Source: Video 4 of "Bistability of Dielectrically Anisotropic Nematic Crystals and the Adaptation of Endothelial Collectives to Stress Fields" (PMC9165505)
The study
The authors grow human umbilical vein endothelial cells (HUVECs) in a parallel-plate flow bioreactor, expose them to unidirectional laminar flow giving low (1.4 Pa) or high (8 Pa) wall shear stress, and study cell shape, orientation and polarity. They compare the cells with a liquid crystal model.

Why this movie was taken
Most experiments use confluent monolayers; this one appears to be the comparison with isolated cells under the same flow conditions (identified from file order and the sparse cells; the caption gives no detail). Top: grey transmitted-light view, apparently DIC, with no fluorescent marker; clock in hours:minutes, 00:00 to 18:15; scale bar 100 µm; the white arrow presumably shows flow direction (left to right). Bottom: a plot of the applied wall shear stress (Pa) against time (min), drawn as the movie runs: about 1.4 Pa until about 410 min, then a sudden step to about 7.5 Pa until the end. No drug treatment is mentioned for this movie. The frame interval is not stated.

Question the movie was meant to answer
How do isolated endothelial cells behave, in shape, orientation and position, under flow at the two levels of wall shear stress?

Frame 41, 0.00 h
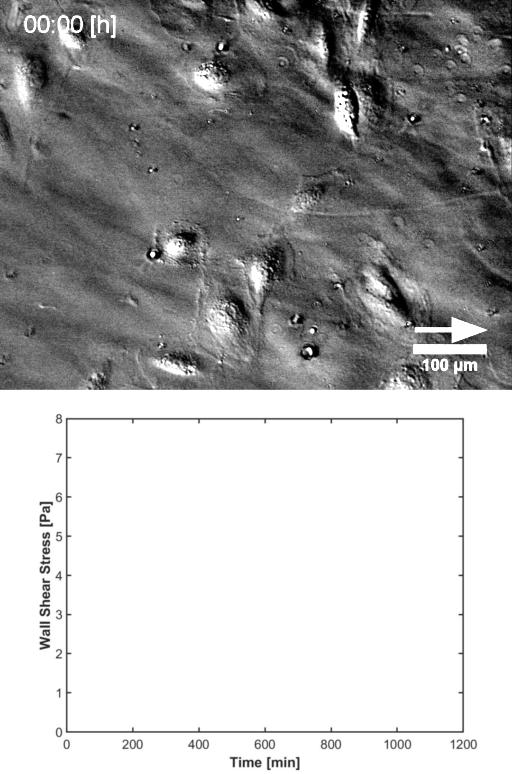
These are human umbilical vein endothelial cells, the lining cells of a fetal vein, seeded so sparsely that most stand alone or touch only one or two neighbours. Each cell grips the substrate through integrin adhesions tied to actin stress fibres, and spreads and crawls by pushing out lamellipodia. In confluent layers, endothelial cells sense shear through several routes, including the junctional PECAM-1/VE-cadherin/VEGFR2 complex, integrins, ion channels and the glycocalyx, and over hours they remodel actin and reorient: in the same study's monolayers many cells lengthen along the flow or obliquely to it at 1.4 Pa, but across it at 8 Pa. Isolated cells largely lack the junctional route and the mechanical constraint of neighbours, so the experiment asks what a single cell does under 1.4 Pa and then about 7.5 Pa.

At the start, the cells are attached and spread, with no shared direction. One thick, spindle-shaped cell lies nearly across the flow axis, another is oblique, and others are broad, with a granular region, probably organelles around the nucleus, raised above a margin so thin that it barely shows in this unlabelled contrast. Faint lines beside some cells are probably lamella edges or retraction fibres. Small, round, refractile bodies are probably dead cells or fragments. The shear trace is still empty, so this mixed orientation serves as the baseline; one frame cannot show whether the cells are migrating.

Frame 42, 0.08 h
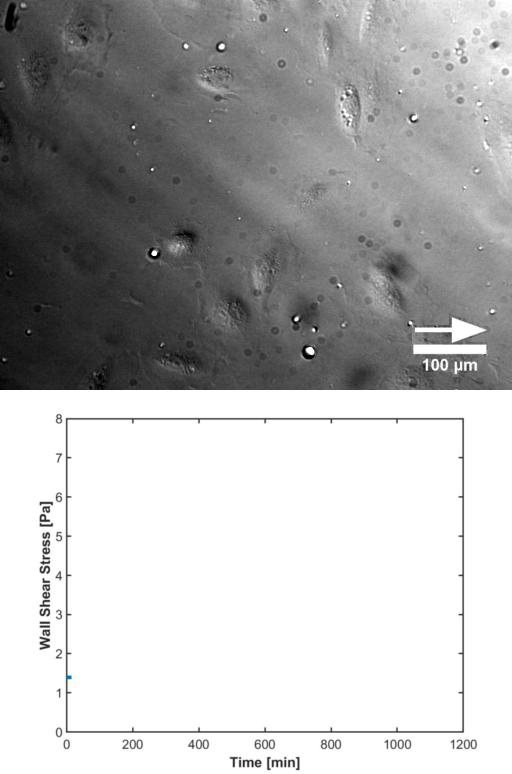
The cells have just come under flow at about 1.4 Pa, and they hold their positions and mixed orientations. The spindle-shaped cell still lies nearly across the flow and its neighbour downstream is still oblique, so five minutes of shear has neither dislodged nor turned them. Their adhesions evidently bear this load. The change in illumination and focus softens cell relief and hides thin margins, so the flatter look is not evidence of spreading or retraction.

In other endothelial studies, ion channels, calcium and nitric oxide signalling respond to flow within seconds to minutes, whereas rebuilding stress fibres and adhesions to reorient a cell takes hours. Early signalling has probably begun here, but nothing in this unlabelled view reports it. The spindle cell now shows round inclusions around its granular centre, probably vacuoles or lipid droplets. They were already visible as dark dots, so they are not a response to flow.

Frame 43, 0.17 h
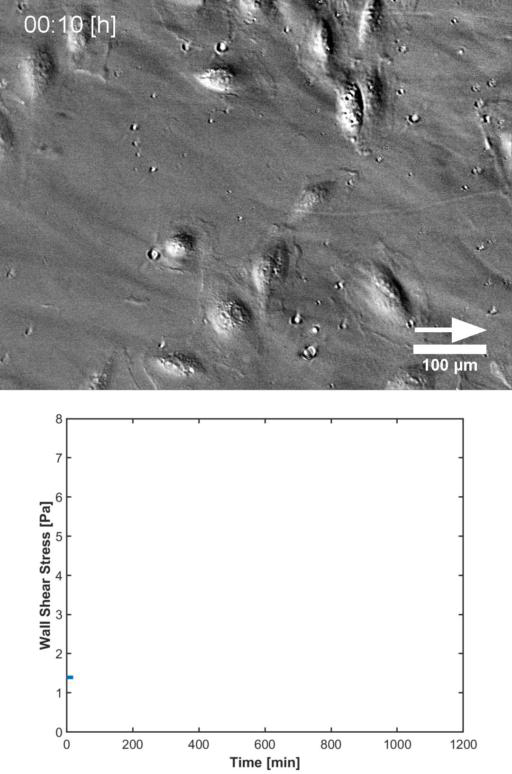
The cells are still holding nearly the same places and mixed orientations after about ten minutes at 1.4 Pa. The spindle cell remains nearly crosswise to the flow, its downstream neighbour remains oblique, and the compact cell beside the refractile body has not moved downstream. Adhesions are therefore still resisting the drag, with no visible turning. A compact cell farther upstream and the spindle have crept downstream by several micrometres at most, too little to separate from ordinary crawling. The apparent thickening of the cell bodies reflects restored contrast and flattened illumination, not contraction.

The clearer relief shows how these cells are built: a raised centre, in one cell with a rounded outline that is probably the nucleus ringed by granules, surrounded by a very thin lamella. Faint curved lines well outside several bodies are probably lamella margins or retraction fibres. Some lie near neighbouring cells, so cells that look isolated could be touching, and the first note's "mostly alone" should be held loosely. Any early shear signalling remains invisible here.

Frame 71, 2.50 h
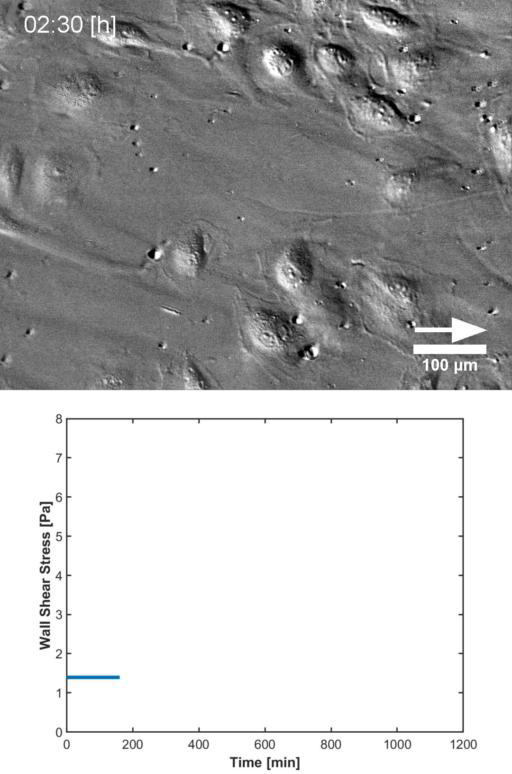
The isolated cells are now crawling, mostly downstream, without lining up along the flow. Attached debris stays fixed while each cell advances by its own amount, which excludes stage drift. The small cell in the central gap travels roughly 115 µm, about 50 µm per hour, and a compact cell upstream of the spindle cluster covers nearly 90 µm. The cell beside the fixed refractile body barely moves.

The small cell shows active migration rather than passive sliding: a broad lamella leads while a narrow, upstream tail forms and later withdraws. In other sparse endothelial cells, shear biases Rac-driven lamellipodia and new adhesions toward the downstream edge; that probably happens here, though without a no-flow comparison the bias cannot be firmly credited to flow.

The crosswise spindle cell draws in its tapered tip by about 1.3 h, then spreads into a broad, angular shape. Several others also look broad, so at 1.4 Pa migration precedes any shared elongation or alignment.

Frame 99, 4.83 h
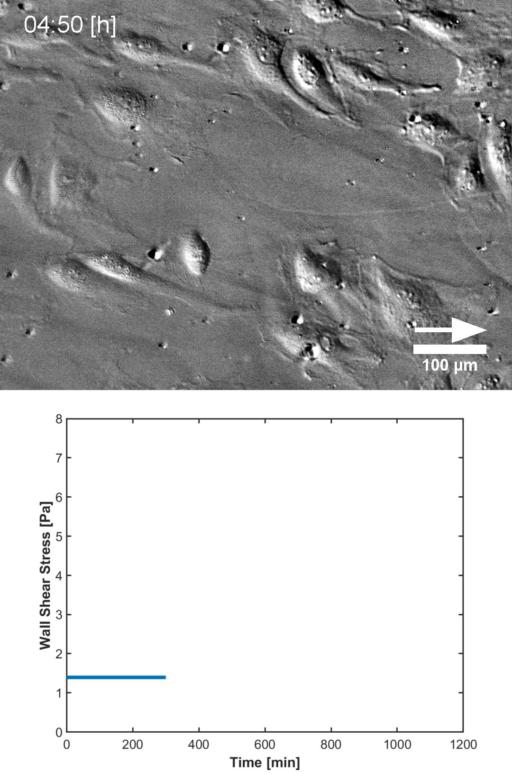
The cells keep crawling downstream at 1.4 Pa, but in bursts, and their shapes diverge instead of converging on the flow axis. The small cell in the gap advances about 95 µm, most of it between roughly 3.3 and 4.1 h, then stalls beside a downstream neighbour. That fits contact inhibition of locomotion, though one case cannot separate it from an ordinary pause.

A long cell entering from upstream moves its body at about 55 µm per hour behind a thin process pointing obliquely downstream, and another follows it. Because its process was already extended at 2.5 h, flow need not have newly elongated it. In the upstream cluster, one compact cell does extend a process along the flow, while its rounder neighbour lengthens obliquely. The migrating cells' elongation probably reflects front-to-rear traction. The cell by the refractile body instead draws in its margins, thickens into a crosswise oval and barely moves; early mitotic rounding could do this as well as simple retraction. There is still no shared alignment.

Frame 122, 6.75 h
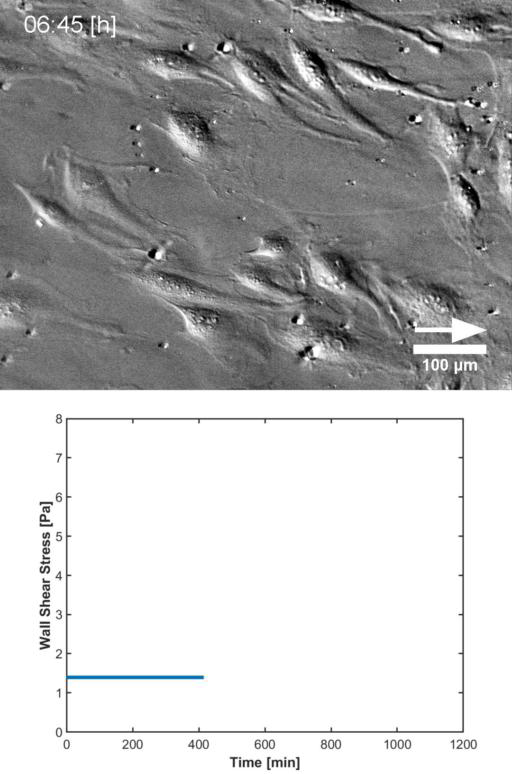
One cell divides at 1.4 Pa while its neighbours keep crawling. The cell beside the refractile body rounds up by about 5.0 to 5.2 h, pinches in two at about 5.3 h and is two flattening cells by 5.5 h, so its earlier crosswise oval was probably the start of mitotic rounding. Rounded mitotic cells usually keep hold through retraction fibres and residual adhesions, which probably explains why it was not swept away. The daughters respread and crawl downstream, one about 115 µm in 1.25 h, the other roughly half that.

The follower of the long cell moves past it, covering roughly 190 µm. The granular cell in the upper gap stretches obliquely until about 6.1 h, then withdraws its tail and shortens, the protrude-then-retract cycle of active crawling.

Many cells now taper obliquely downstream with a similar tilt, notably in the upstream cluster. This hints at shared orientation, but off the flow axis. Faint fixed streaks on the substrate run in a similar oblique direction, so surface texture could guide them, as could neighbour contacts or chance. Shear has not yet stepped up.

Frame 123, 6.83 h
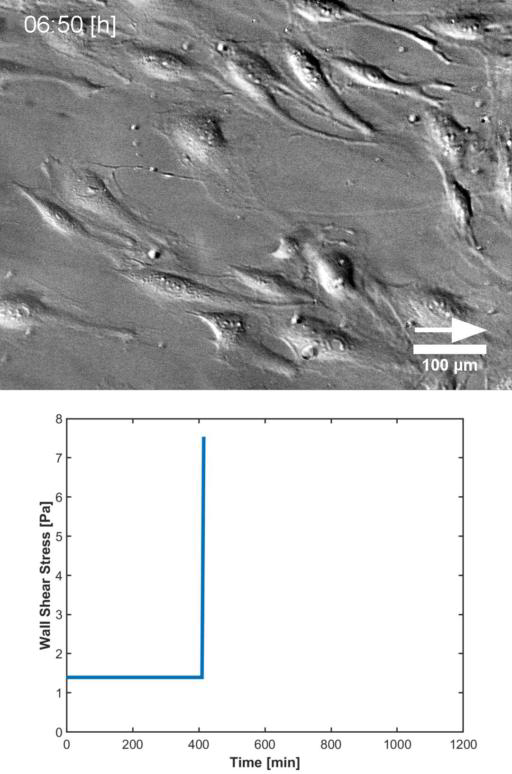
The isolated cells come through a more than fivefold rise in shear, to about 7.5 Pa, and none in view is swept away, although some small debris near the upper right cells disappears. Drag on a cell of 1000 µm² would be only several nanonewtons, probably well within what its adhesions can bear.

The clock advances only five minutes, yet most moving cells have gained about as much ground as in the previous half hour and in the same direction: about 40 µm for the follower and nearly 30 µm for the granular cell. Cells that were stationary mostly still are, and five-minute steps are ordinary again straight afterwards. The view has also shifted slightly and been refocused. Recording was therefore probably interrupted for around half an hour while the flow was changed, so these advances look like continued crawling rather than a jump caused by shear, and the first minutes of the response may be missing.

The small cell in the lower cluster has drawn in its upstream tail, and the follower below it has a smooth, concave rear edge. Rear adhesions releasing under added drag, Rho-driven contraction or ordinary crawling could each do this. The small cell's neighbour is thicker and more compact, through contraction or possibly early mitotic rounding. Most cells keep their oblique tilt; sharper outlines may reflect refocusing, so they do not establish widespread contraction.

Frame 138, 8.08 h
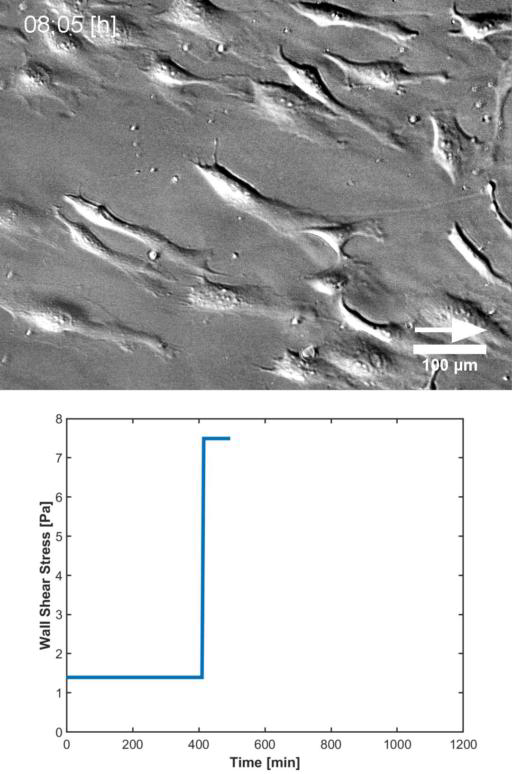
The cells have contracted into narrow, raised spindles at about 7.5 Pa, keeping an oblique tilt. The change is delayed: the central granular cell stays broad until about 7.25 h, pulls its margins into concave edges by 7.5 h and is a long spindle soon after, with a thin spike, probably a retraction fibre, left at its upstream edge. An upstream neighbour narrows similarly. The contraction comes about half an hour into the high-shear record, and perhaps longer after the step itself if time went unrecorded. Such a lag fits shear-triggered RhoA/ROCK contraction and adhesion turnover better than drag alone, though nothing here reports either.

The lower-cluster cell I suspected of rounding for mitosis instead becomes a crescent. Its strand to the small cell thins and disappears after 7.83 h, and a steep pair downstream also separates, so contraction and migration are pulling contacts apart. Attached debris stays fixed while several bodies advance roughly 40 to 75 µm, some along their tilted axes. Elongation has therefore increased without alignment along flow.

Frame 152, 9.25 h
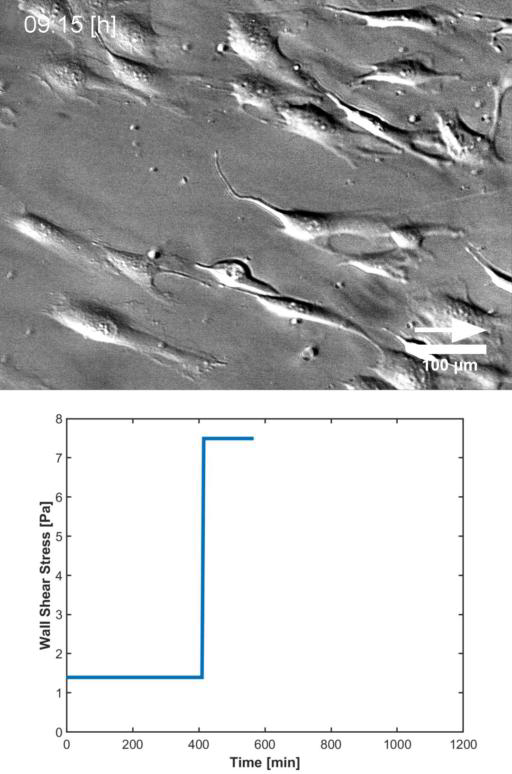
The cells now crawl downstream fast at about 7.5 Pa, and their rears limit how freely they move. The central spindle advances steadily by roughly 100 µm, while the tip of its upstream spike stays nearly fixed and the spike stretches into a long, curved tail. This supports a retraction fibre held by a lingering rear adhesion. Its front spreads more nearly along the flow.

In the pair upstream, one spindle pulls its rear into a raised bulge by 8.5 h, then travels about 160 µm in 45 minutes behind a thin leading process, passing debris that stays put. Rear release, contractility and drag on the taller body probably combine; the bulge alone does not show mitosis.

The granular cell ahead narrows only after about 8.25 h, so contraction is staggered between cells. In the lower cluster, a compact cell just above the crescent sends out and withdraws flow-directed processes, while the crescent itself slides obliquely downstream. Some cells near the upper right now lie nearly along the flow, but many remain oblique, so alignment is partial at most.

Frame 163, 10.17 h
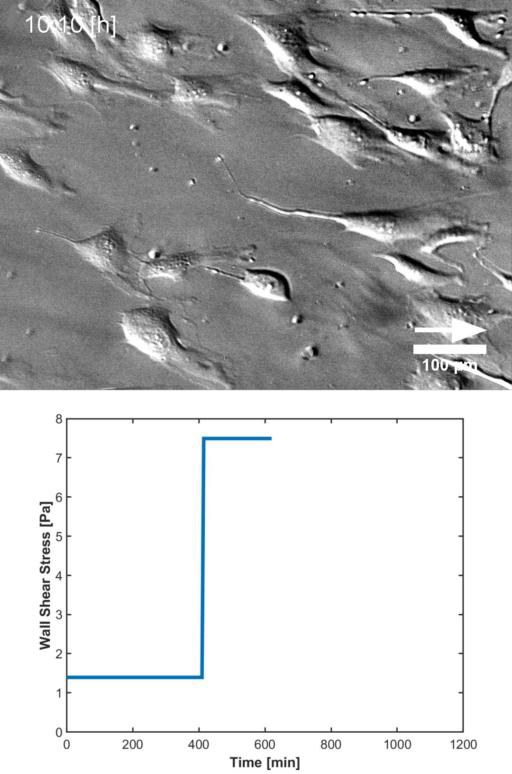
One endothelial cell loses its hold, probably the clearest detachment so far, about three hours after the step to 7.5 Pa. The long spindle just downstream of the bulging cell is still anchored at 9.92 h, has recoiled into a short, curled body by 10.00 h, and is gone five minutes later. Such abrupt shortening suggests its end adhesions failed under contractile tension, leaving a taller body for flow to peel off. Death or mitotic rounding could also weaken attachment, and its departure itself was not captured. Surviving the initial step therefore did not guarantee lasting adhesion.

The bulging neighbour withdraws its front and becomes a teardrop, but its upstream tail still holds. The central spindle advances roughly 105 µm while its tail tip barely moves, stretching the tail to nearly 200 µm. The granular cell by the refractile body extends a process along the flow, whereas a cell below shortens and broadens. Migration stays downstream-biased; alignment stays partial.

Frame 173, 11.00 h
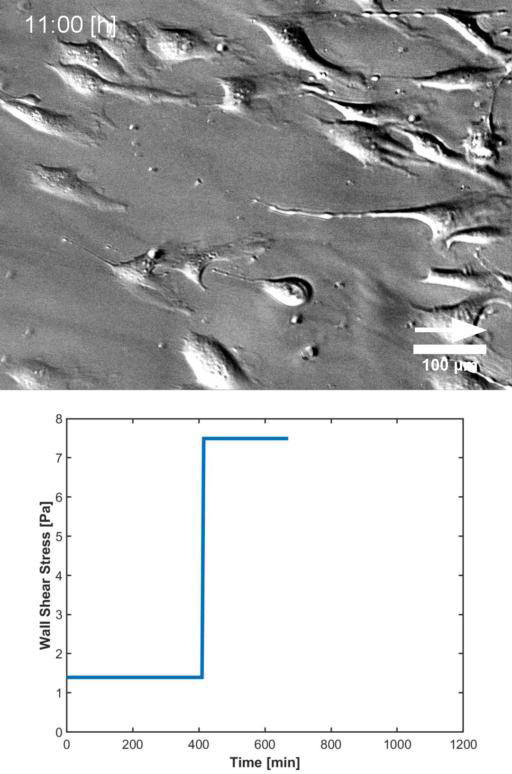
The endothelial cells keep crawling downstream at about 7.5 Pa, and the central spindle's rear anchor finally yields, though only in part. Between 10.33 and 10.58 h the tail's thin end leaves its long-held spot and draws in about 70 µm, stopping where the thicker tail begins. That point barely moves afterwards while the body advances roughly another 100 µm, so the tail is now straight, nearly along the flow and over 200 µm long. The tail therefore probably has several adhesions that fail one by one, and its alignment reflects tension and drag rather than reorientation of the whole cell.

The teardrop cell, taller and rounder, gains only about 30 µm while its tail tip creeps forward. The cell below it covers about 80 µm along its oblique axis, so travel need not wait for alignment. The granular cell by the refractile body forms a concave edge, probably contractile actin strung between adhesions, as its upstream neighbour closes in. No further detachment is clear, and most bodies remain oblique.

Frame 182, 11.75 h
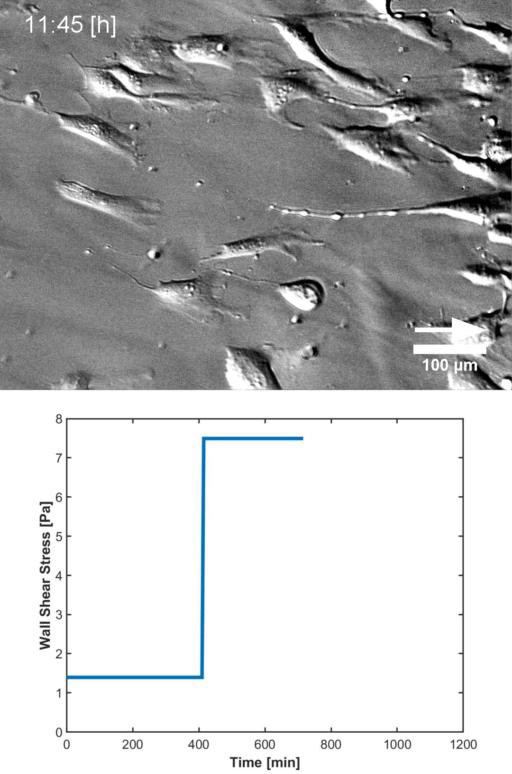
The cells keep advancing at about 7.5 Pa, and slow rear release leaves several trailing long tails. The central spindle's tail tip creeps only about 20 µm, gradually, so the anchor slips rather than snapping. The tail becomes more visibly beaded, probably as tension and thinning gather membrane and cytoplasm into swellings along it. Two cells in the cluster above also draw out beaded tails as their bodies move downstream. The spindle's hooked side process thins to a remnant by 11.67 h and then disappears, probably pulled in, smoothing that flank.

The granular cell loses its concave lobe early, pulls away from its upstream neighbour and becomes a slim spindle roughly 70 µm farther downstream, tilted slightly off the flow and opposite to most cells. That neighbour follows, so their contact did not hold them. The teardrop cell advances under 20 µm, still tethered. Shared alignment remains partial, and no further detachment is clear.

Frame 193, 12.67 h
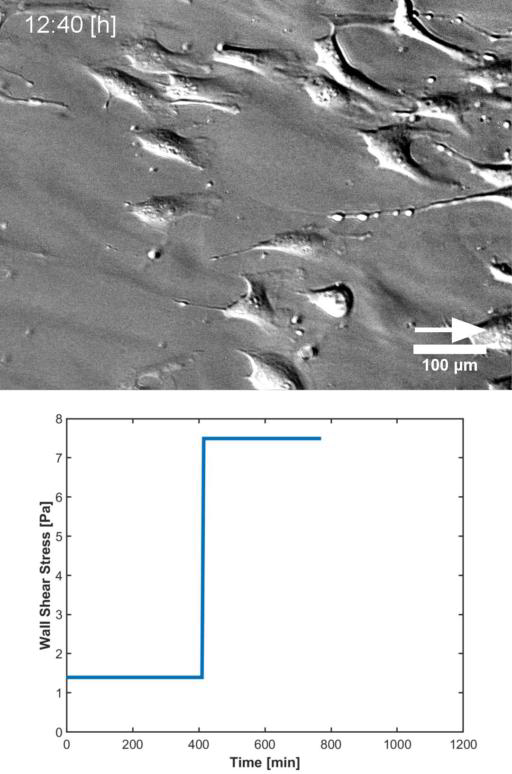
The teardrop cell pulls most of its tail in at about 7.5 Pa, and the central spindle's long tail is reeled in. The teardrop gains under 10 µm before 12.17 h, then about 30 µm in the next half hour as its thin tail shortens to a stub, so its rear hold is loosening even if the stub may still be attached. A follower spreads a broad, ruffling lamella toward that tail at about the same time, so contact may have helped loosen it, but tension alone could do so. By 12.67 h the follower's lamella has largely gone, leaving a compact body with concave edges and its own thin tail, another protrude-then-contract cycle.

The central spindle's tail tip jumps about 30 µm by 11.92 h, then advances steadily by about 50 µm. Its swellings enlarge and crowd together near the tip, probably as retracting membrane and cytoplasm collect there.

Two spindles farther upstream shorten and broaden while travelling roughly 80 to 95 µm, so fast migration does not require sustained elongation. No new detachment is clear, and alignment remains partial.

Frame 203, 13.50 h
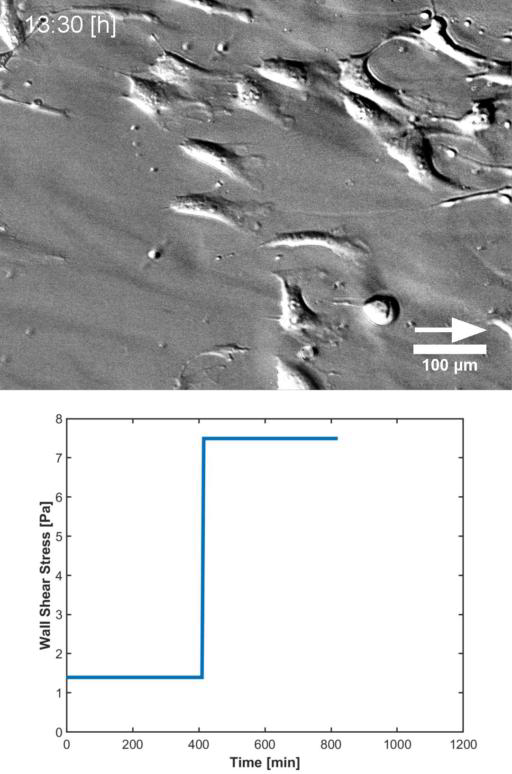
The endothelial cells release rear attachments abruptly at about 7.5 Pa, while the teardrop cell rounds up and probably weakens its grip. It moves only slightly until 13.00 h, then about 50 µm in half an hour, drawing its stub into a thin tether, so part of its rear still holds. By 13.50 h it is a smooth sphere with a dark internal line. Mitotic rounding could explain this, with the line as a possible metaphase plate, but contraction before detachment remains possible. Its downstream shift suggests drag pulling a poorly anchored body.

Its follower loses its long tail between 12.92 and 13.08 h, leaving a short stub and a concave rear edge lying across the flow. Release thus need not align a cell. In the same ten minutes the central spindle's beaded tail tip recoils roughly 90 µm, then slows; a faint strand upstream is probably a retraction fibre.

Two cells farther upstream advance about 60 µm behind thin, splayed lamellae, showing active crawling continues. Alignment remains partial.

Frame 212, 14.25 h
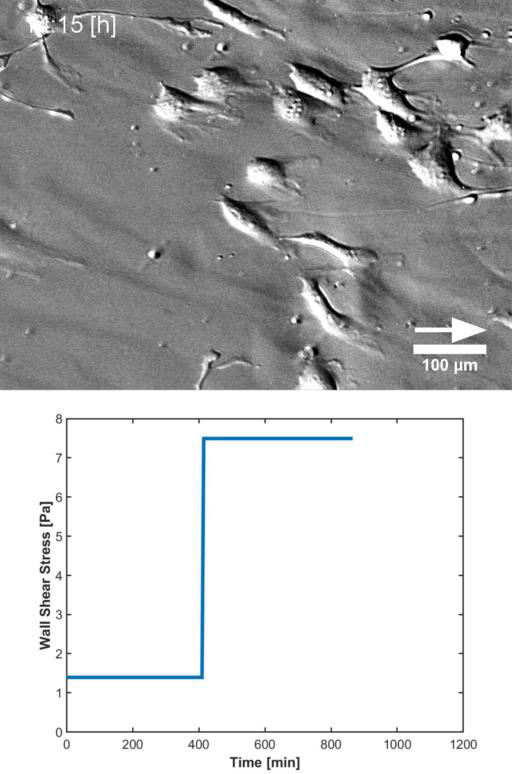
The rounded endothelial cell gives way at about 7.5 Pa. It slides roughly 70 µm downstream between 13.50 and 14.00 h, faster than its crawling neighbours, with its tether shortening, and is gone by 14.17 h. It shows no leading lamella and a single cell under drag would leave almost at once if free, so a few remaining adhesions or retraction fibres probably slip and re-form before failing. No division is seen first, so mitosis stays unproven.

The cell behind it keeps its concave rear until about 14.00 h, then draws into a narrow oblique spindle by 14.17 h. Farther upstream, one cell's tip reaches the rear of the spindle ahead by about 13.75 h; it then withdraws its second, flow-directed process and lengthens along the oblique one, so contact may be selecting which front survives. The cell above it instead becomes compact while advancing about 70 µm. Adhesion and neighbours therefore shape these cells as well as flow, and most still lie oblique.

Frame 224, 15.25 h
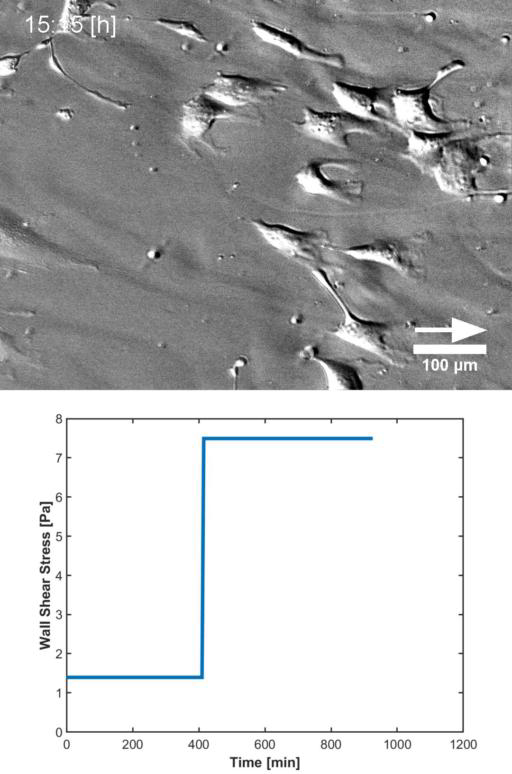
The endothelial cells keep shedding attachments at about 7.5 Pa, and another cell is lost. The bright cell near the upper right, joined by a thin strand to the cluster, rounds into a compact body by 14.58 h and is gone five minutes later. The strand stays, its blunt tip holding close to where the body was while the cell at its other end advances. The body probably tore away, leaving an adherent remnant or exposing a neighbour's process; mitotic rounding or death could again have loosened it.

The cell above the spindle pair advances about 65 µm while its broad lamella resolves into two flow-directed arms with a concave edge between them, probably where actin tension or retraction pulls the unsupported front inward. The lowest spindle moves about 50 µm and thins its rear into a tail, curved at 14.75 h and straight but oblique by 15.25 h, as expected for a stretched, anchored fibre. The narrow cell ahead of the pair spreads a downstream lamella and now lies nearer the flow; most others remain oblique.

